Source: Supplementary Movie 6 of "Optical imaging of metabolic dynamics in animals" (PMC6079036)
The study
The authors give cells and animals heavy water (D2O), whose deuterium is built into newly made molecules as carbon-deuterium (C-D) bonds, and image these bonds by stimulated Raman scattering (SRS) microscopy, without fluorescent labels.

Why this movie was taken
It is the control for the recording of deuterium-labelled lipids (2135 cm-1) in a live fourth-stage C. elegans larva grown for 4 h on plates containing 20% D2O. Here the recording is made with the resonance off, so the signal is non-resonance background rather than C-D signal. Live worms were put on a 4% agarose pad in M9 solution with 0.1 µm polystyrene beads to reduce movement. Single panel, one worm; green is a display colour for detected intensity, not a fluorescent marker. The strain is not stated for this movie (probably wild type N2). 15 frames, 512 by 512 pixels; frame interval and scale are not given, and no clock or scale bar is visible.

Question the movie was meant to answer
What signal, if any, is recorded from a living worm with the resonance off, where is it, and does the worm change position or shape during the recording?

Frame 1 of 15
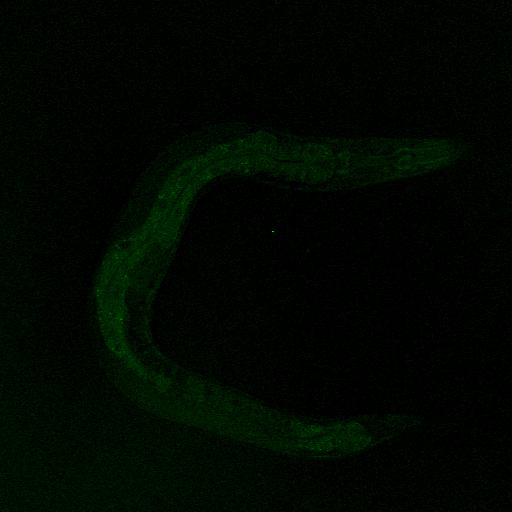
The animal is a live fourth-stage C. elegans larva, a feeding worm close to adulthood whose muscular pharynx pumps bacteria into a tube of intestinal cells. The intestine absorbs food, makes lipids and stores much of the worm's fat, while the gonad beside it is growing and the body-wall muscles bend the animal. During 4 h on 20% D2O, newly made fatty acids should have acquired C-D bonds, which SRS detects at 2135 cm-1. Here the resonance is off, so the recording asks how much signal the tissue gives without that vibration.

The worm lies in an open C, and its tissues give a weak but structured background. In the head, the two pharyngeal bulbs are faintly outlined, and a dark slit behind the rear bulb probably marks the start of the gut lumen. The intestine is the brightest organ, running from behind the pharynx to just past mid-body, where it leaves the optical section, and reappearing as a short bright block before the tail. Its pigmented granules may absorb light, though dense cytoplasm could also scatter or refract it. The dimmer tissue between those stretches, with a row of round dark spots like germ-cell nuclei on the inner side, is probably the posterior gonad; darker tissue inside the mid-body bend and outside the anterior gut probably also belongs to the reproductive tract. Fine specks in the intestine cannot be read as deuterium-labelled lipid droplets without resonance. One frame cannot show whether the worm is moving or pumping.

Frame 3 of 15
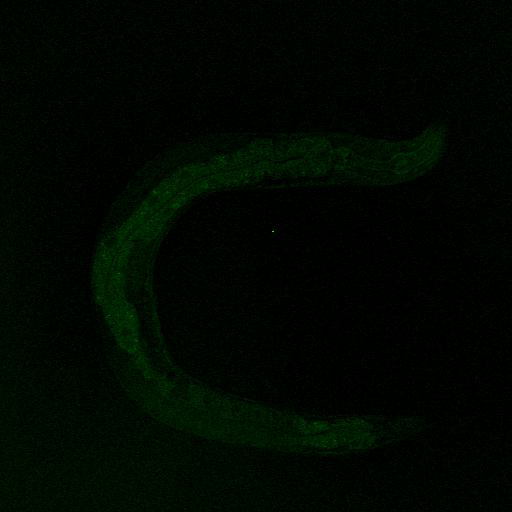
The larva is alive and bending actively: it first swings its nose out of the C, then reshapes the front half of its body. The nose turns while the body behind it barely moves; afterwards the sharp bend behind the pharynx and the straighter stretch following it merge into one smooth arc, while the tail shifts much less. This uneven change fits muscle contraction rather than drift of the pad. In C. elegans, acetylcholine from motor neurons excites muscle on one side, while GABA helps relax the opposite side, and head muscles can be controlled separately. The outward side is probably dorsal, since the likely gonad lies along the inside of the C at mid-body. Whether this is exploratory or a struggle against the beads is unclear.

The weak background travels with the intestine, so it belongs to the tissue. A longer, wavy gut lumen is now visible, probably because bending or slight rolling brought it into focus. Neither this nor shifting specks shows lipid synthesis.

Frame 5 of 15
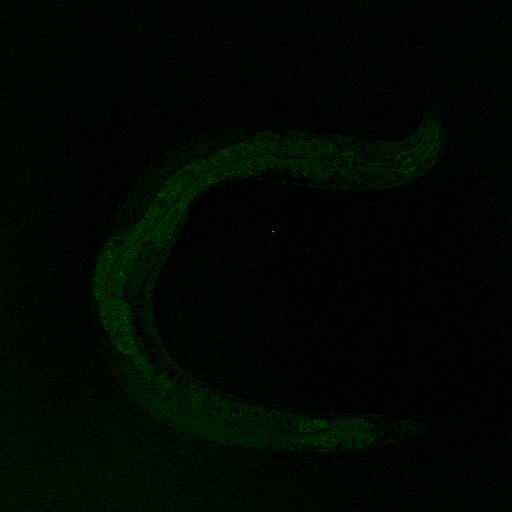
The larva keeps bending without going anywhere. The head muscles curl the nose further outward, probably dorsally, so the pharynx curves more tightly. Behind it, the smooth arc breaks into two bends, one in the anterior intestine and one near mid-body, with a straighter stretch between them. The shape passes through an intermediate before reaching this. It partly restores the earlier posture of a sharp bend plus straight stretch, so muscle activity in the front half probably alternates instead of holding one contraction.

In freely crawling C. elegans, bends travel along the whole body and push it forward. Here the rear half and tail hardly change and the pharynx-intestine junction stays nearly in place, so no productive wave is evident; friction from the beads and pad probably resists it. A fixed speck outside the worm argues against drift.

The intestine remains the brightest tissue, keeping a similar weak background as it bends, with no new bright structures. The notched inner edge of the anterior gut may be tissue puckering on the compressed side, or a change in focus.

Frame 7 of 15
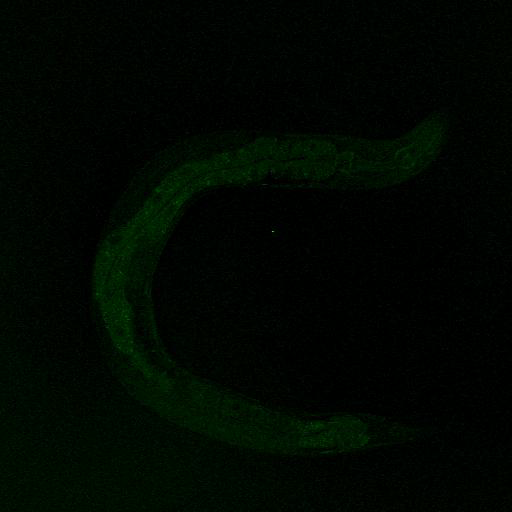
The larva pauses, then eases its tight bends. Its posture hardly changes at first; the head then partly uncurls, pointing the nose more obliquely away from the body, while the two anterior bends soften into a rounder arc. The outward-side head muscles have probably relaxed, perhaps with contraction opposite, though elastic recoil of the pressurised body and cuticle could help. The rear now joins in, straightening behind mid-body and tilting the tail slightly, but the pharynx-intestine junction stays almost in place, so the worm still gains no ground. Whether this is a weak body wave or separate local adjustments is unclear.

The front pharyngeal bulb now shows as an oval, probably because the head's tilt changed the optical section; pumping cannot be judged. Several round, darker spots within the intestine are probably nuclei, which exclude the cytoplasmic granules. This fits a background arising mainly from granular cytoplasm. Its strength is little changed, so movement redistributes the signal without revealing C-D lipid.

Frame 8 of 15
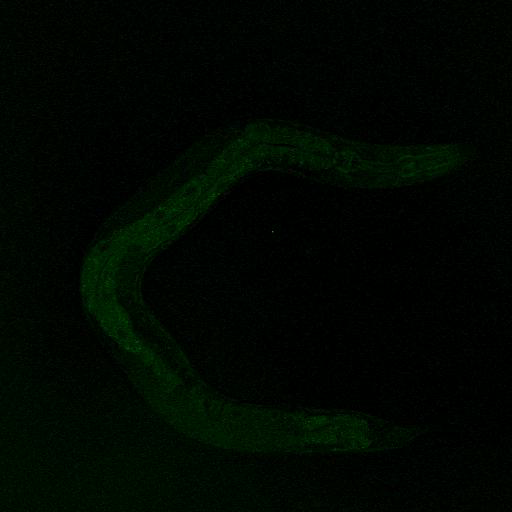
The larva bends again after its partial relaxation, and this time the whole body takes part. The head muscles let the nose uncurl until the pharynx lies almost straight, leaving only a shallow outward curve ahead of the gut. Behind it, the round arc sharpens into separate bends at the anterior gut, at mid-body and in the gonad-filled rear half, joined by straighter stretches and spaced about a quarter of the body length apart. All three curve toward the probable ventral side, so ventral muscles are probably shortening there. Such regular spacing is what a body wave would give, though one posture cannot show its direction. The mid-body pushes outward while the gut ahead of it swings inward, as expected when curvature shifts along a body of nearly fixed length. The pharynx-intestine junction and hind gut barely move, so bending still yields no clear progress.

The straightened head shows the anterior pharynx lengthwise, while a dark oval in the anterior gut is probably another nucleus brought into focus. The intestine keeps about the same weak background through this large change of shape, and no droplet-like C-D signal appears.

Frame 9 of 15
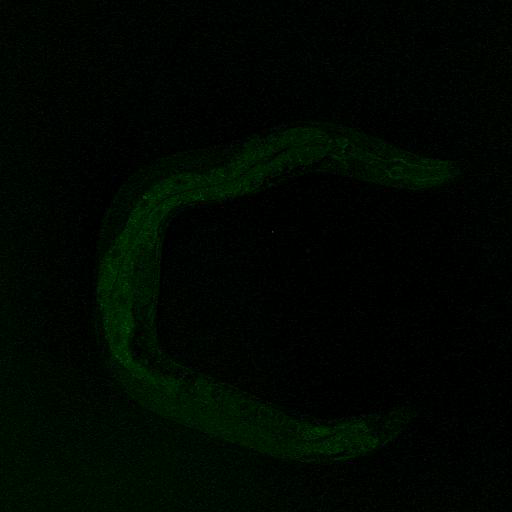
The larva redistributes its bends along the body, which strengthens the case for coordinated wave activity over isolated local twitches. The strongly curved mid-body has straightened, and curvature now sits ahead of it in the gut, behind it, and again at the pharynx-intestine junction. A reverse curve appears in the anterior intestine, and the tail, nearly straight before, hooks toward the probable ventral side. Ventral muscles have therefore probably relaxed at mid-body and shortened in the neighbouring stretches. The whole pattern fits a shift of about a tenth of the body length toward the head (a reversal) somewhat better than a similar shift toward the tail (forward crawling), but two postures with such closely spaced bends cannot settle it. The junction hardly advances, so either wave still slips or stalls.

Dim tissue along the outer side of the anterior gut, present since the first frame, follows this bend without changing its boundary. It lies opposite the likely ventral gonad at mid-body and is probably the reflexed anterior gonad arm, because in hermaphrodites each arm turns and grows back along the dorsal side toward mid-body until about the L4-to-adult molt (PMC11488634). The intestine, with its dark lumen and nuclei, keeps its weak granular background through this large reshaping, with no clear droplet-like signal.

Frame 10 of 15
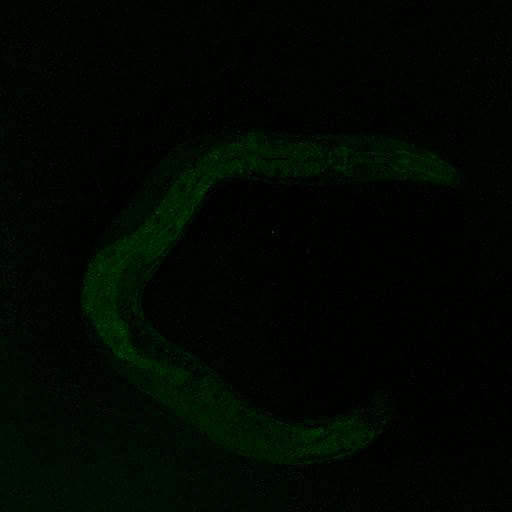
The larva sends curvature through its whole body again, and the bends have most likely moved toward the head. The anterior-gut bend now sits closer to the pharynx, replacing the gentle reverse curve. The bend behind mid-body has shifted onto mid-body, and the tail hook has deepened and spread forward. In C. elegans, head-directed waves drive reversal, through A-type motor neurons under command interneurons such as AVA. This is therefore probably a reversal attempt, but if a wave covered most of a cycle between frames, the true direction could be the opposite. The nose and pharynx-intestine junction gain little ground, so thrust is still being lost.

The pharynx, now nearly straight, shows both bulbs and the narrow isthmus between them. The anterior gut's ventral edge remains notched though that stretch is straight, which weakens the earlier idea of compression puckering. The dim tissue dorsal to the gut keeps its mid-body boundary, supporting a gonad arm. The weak granular background persists, without droplet-like signal.

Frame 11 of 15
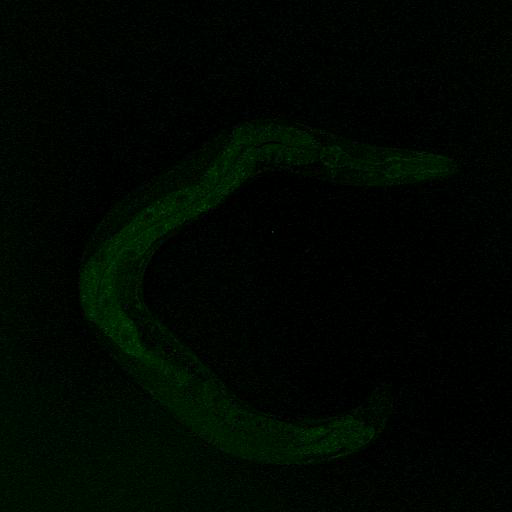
The larva's anterior ventral bend moves further toward the head, which strengthens the case for a reversal wave. The dark stretch of gut lumen behind the pharynx serves as a landmark: it was straight and is now arched, so the bend has travelled through the tissue. The body just behind it has become nearly straight, and the mid-body bend broadens forward. Ventral muscles are therefore probably shortening progressively nearer the head and relaxing behind each bend; the straight stretch gives little sign of active dorsal shortening. This step, about 6% of the body length, continues the previous direction, making the alternative of a wave that had nearly completed a cycle less likely.

The nose lifts slightly dorsally, and the pharyngeal bulbs and front of the gut shift backward by about 1% of the body length. That fits weak reversal, but bending alone could also pull the head back. The hind gut and tail stay almost still, so most of the thrust is lost.

The notched gut edge and dorsal dim tissue move with the body, confirming that they are anatomical. The intestine's weak background is unchanged, still without droplet-like signal.

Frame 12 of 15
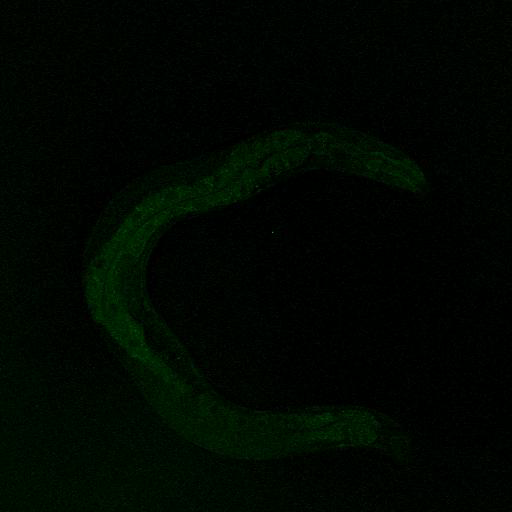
The larva carries its ventral bend onto the neck and head and flips its tail the opposite way. The anterior bend has moved from the gut to the pharynx-intestine junction, so the nose, lifted slightly dorsally before, now curls ventrally. A shallow dorsal bend follows it in the anterior gut, where dorsal muscles are probably shortening behind the ventral crest. The mid-body bend again spreads forward, and the ventral curvature that lay near the hind gut now forms a distinct bend further forward in the gonad-filled rear half. All three move headward together, by about 8% of the body length, which strongly supports a reversal wave.

The tail, which held a ventral hook through the last interval, now points dorsally, so ventral tail muscles have probably relaxed while dorsal ones shortened. In reversing C. elegans, bends travel from the rear toward the head (PMC5780044), so this may be the next half-cycle, although a separate tail flick would look the same until the bend travels.

The rear pharyngeal bulb draws back slightly, but the end of the gut stays almost in place, so the worm is still mostly bending in place. The intestine keeps its weak granular background through this reshaping, giving no sign of droplet-like C-D signal.

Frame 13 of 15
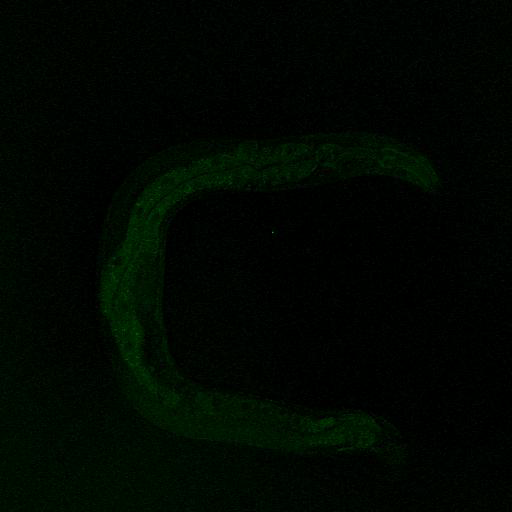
The larva continues the headward bending pattern of a reversal attempt. The dark spot at the outer edge of the mid-body gut, probably a nucleus, sat at the mid-body bend and now lies in a nearly straight stretch, because the ventral bend has moved past it into the gut ahead. The bend behind mid-body has likewise shifted forward, so ventral muscles probably shortened in front of each bend as those behind relaxed. Only a straight stretch separates the two bends, which suggests a weak wave riding on a persistent ventral C.

The leading ventral bend has left the neck and now sits in the front of the head: the region around the rear bulb flattens while the nose itself curls more tightly. The wave therefore seems to run out through the head, though head muscles can also bend independently. The dorsal tail bend persists while the hind gut ahead of it straightens, but that tail bend has not clearly travelled.

As the neck flattens, the rear bulb recovers much of its last retreat, so part of that retreat was bending; the front of the gut still lies behind where it was before this bout of waves, which leaves room for a little real backward slip. The intestine keeps its weak granular background, with no clear droplet-like signal.

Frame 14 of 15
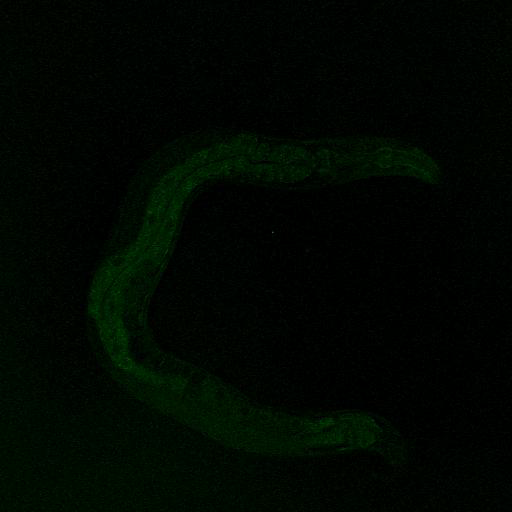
The larva passes its ventral bends further toward the head, by about 5% of the body length, continuing the probable reversal wave. The probable nucleus at the dorsal edge of the mid-body gut marks the shift: the rear ventral bend has drawn up close behind it, while the stretch just ahead is straight, at most very slightly curved dorsally. The anterior bend has also sharpened nearer the pharynx. Ventral muscles are therefore probably shortening in two places with relaxed muscle between them; strong dorsal shortening in between is not evident, so the wave still rides on a ventral C.

The body ahead of the hind gut now curves ventrally, but the dorsal tail bend stays in place. This weakens my earlier suggestion that the tail bend began a travelling dorsal half-cycle; a held or separate tail movement now seems likelier. The pharynx-intestine junction and hind gut hardly move, so the mid-body swings sideways without clear progress.

The intestine keeps its weak granular background, while the probable reproductive tract along its ventral side at mid-body stays darker. No droplet-like signal appears even with this deformation.

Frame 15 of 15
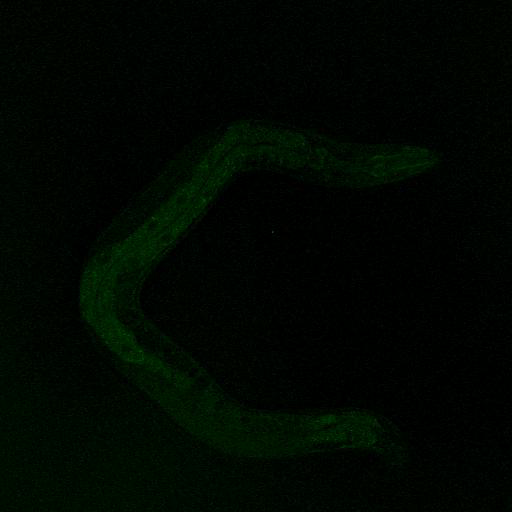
The larva ends the recording still sending ventral bends headward, by about 7% of the body length in this step, which supports the reversal-wave reading. The rear ventral bend now lies over the probable dorsal gut nucleus that it followed before, and the anterior bend has sharpened closer to the pharynx, with a straight stretch between them. The head uncurls and the pharyngeal region now arches dorsally, while a ventral bend forms in the gonad-filled rear half. The dorsal tail posture holds.

The trunk has returned almost exactly to its shape in frame 8, so position can be compared without the effect of bending. Every landmark has slid tailward along the C: the pharynx-intestine junction by about 0.4 body width, the mid-body gut by about 0.2 and the end of the gut by 0.1 to 0.2. The worm has therefore really backed up, but by only 1 to 4% of its length while its bends travelled nearly half of it. Beads raise friction against such pads (PMC3536676), which probably explains part of the poor progress.

Several round, dark spots in the straightened gut are probably nuclei brought into focus. The signal remains weak, granular and strongest in the intestine. Off-resonance tissue thus gives a faint background that follows the moving anatomy, without clear droplet-like signal; it offers no evidence about lipid synthesis.

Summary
The fourth-stage larva bends through changing contraction of its body-wall muscles, carrying its pharynx, gut and growing gonad along. The intestine, its main fat-storing organ, gives the strongest off-resonance background. In frames 1–7 the larva mainly swings its head, curling the nose outward (probably dorsally), and reshapes its front half. From frame 8 the whole body takes part. In frames 9–15 ventral bends about a quarter of a body length apart move headward by 5–8% of the body length per frame, past gut landmarks, which fits a reversal driven by motor circuits; only the step from frame 8 to 9 is ambiguous in direction. The tail flips from a ventral hook at frame 11 to a dorsal bend at frame 12, then holds it. The worm takes nearly the same trunk shape in frames 8 and 15, when its landmarks lie further back: the pharynx-intestine junction by about 0.4 body width, mid-body by 0.2, the end of the gut by 0.1–0.2. It therefore backs up slightly with heavy slip, probably because beads raise friction with the pad (PMC3536676).

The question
The movie answers this for where the signal lies and for movement, less so for its source and size. The worm gives a faint, granular background, strongest in the anterior and hind intestine, about a third lower in the pharynx, and lowest in the mid-body reproductive tract and the dim tissue beside the anterior gut. The posterior gonad is intermediate, but the empty field there is also raised. The background follows the tissues and fades by about a tenth, mostly in the first frames; the recording at 2135 cm-1 with resonance on fades similarly. That recording (Supplementary Movie 4) appears to show the same worm in the same place, with much brighter, coarser gut signal: after subtracting the empty field, the anterior gut here is about a quarter as bright, if both are displayed on one scale, which is not stated. The worm changes shape strongly (frames 7, 10, 12 and 15) but moves little; a speck that stays fixed outside it argues against stage drift.

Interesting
1. Ventral bends move headward while the tail holds dorsally (frames 12–15). In Supplementary Movie 4 bends also run headward while the tail holds a ventral hook for several frames. Tail posture may be uncoupled from the reversal wave, or friction may pin it; A-type motor neurons in different body regions can oscillate separately (PMC5780044). Confidence is high for the headward wave, moderate for a held tail and low for its cause. Timed, faster imaging with calcium reporters in A-type neurons and muscle, at several bead densities, would test this.

2. The gut background spares round spots (frames 7 and 15), which match dark nuclei in the resonance-on recording. Granular cytoplasm, perhaps gut granules, may produce the background by absorption or scattering. Confidence is high for nuclei, low for granules. A *glo-1* mutant, which loses most gut granules (PMC6268011), and changes in pulse delay would help.

3. Dim tissue lies along the outer, probably dorsal, side of the anterior gut and keeps its boundary as the body bends (frames 1–15). It is probably the reflexed anterior gonad arm, and the posterior gonad fills much of the rear half. Yet the two give different backgrounds, perhaps because of the uneven field or focal depth. Confidence is moderate to high for gonad, low for the difference. A germline membrane marker and optical sections would test it.

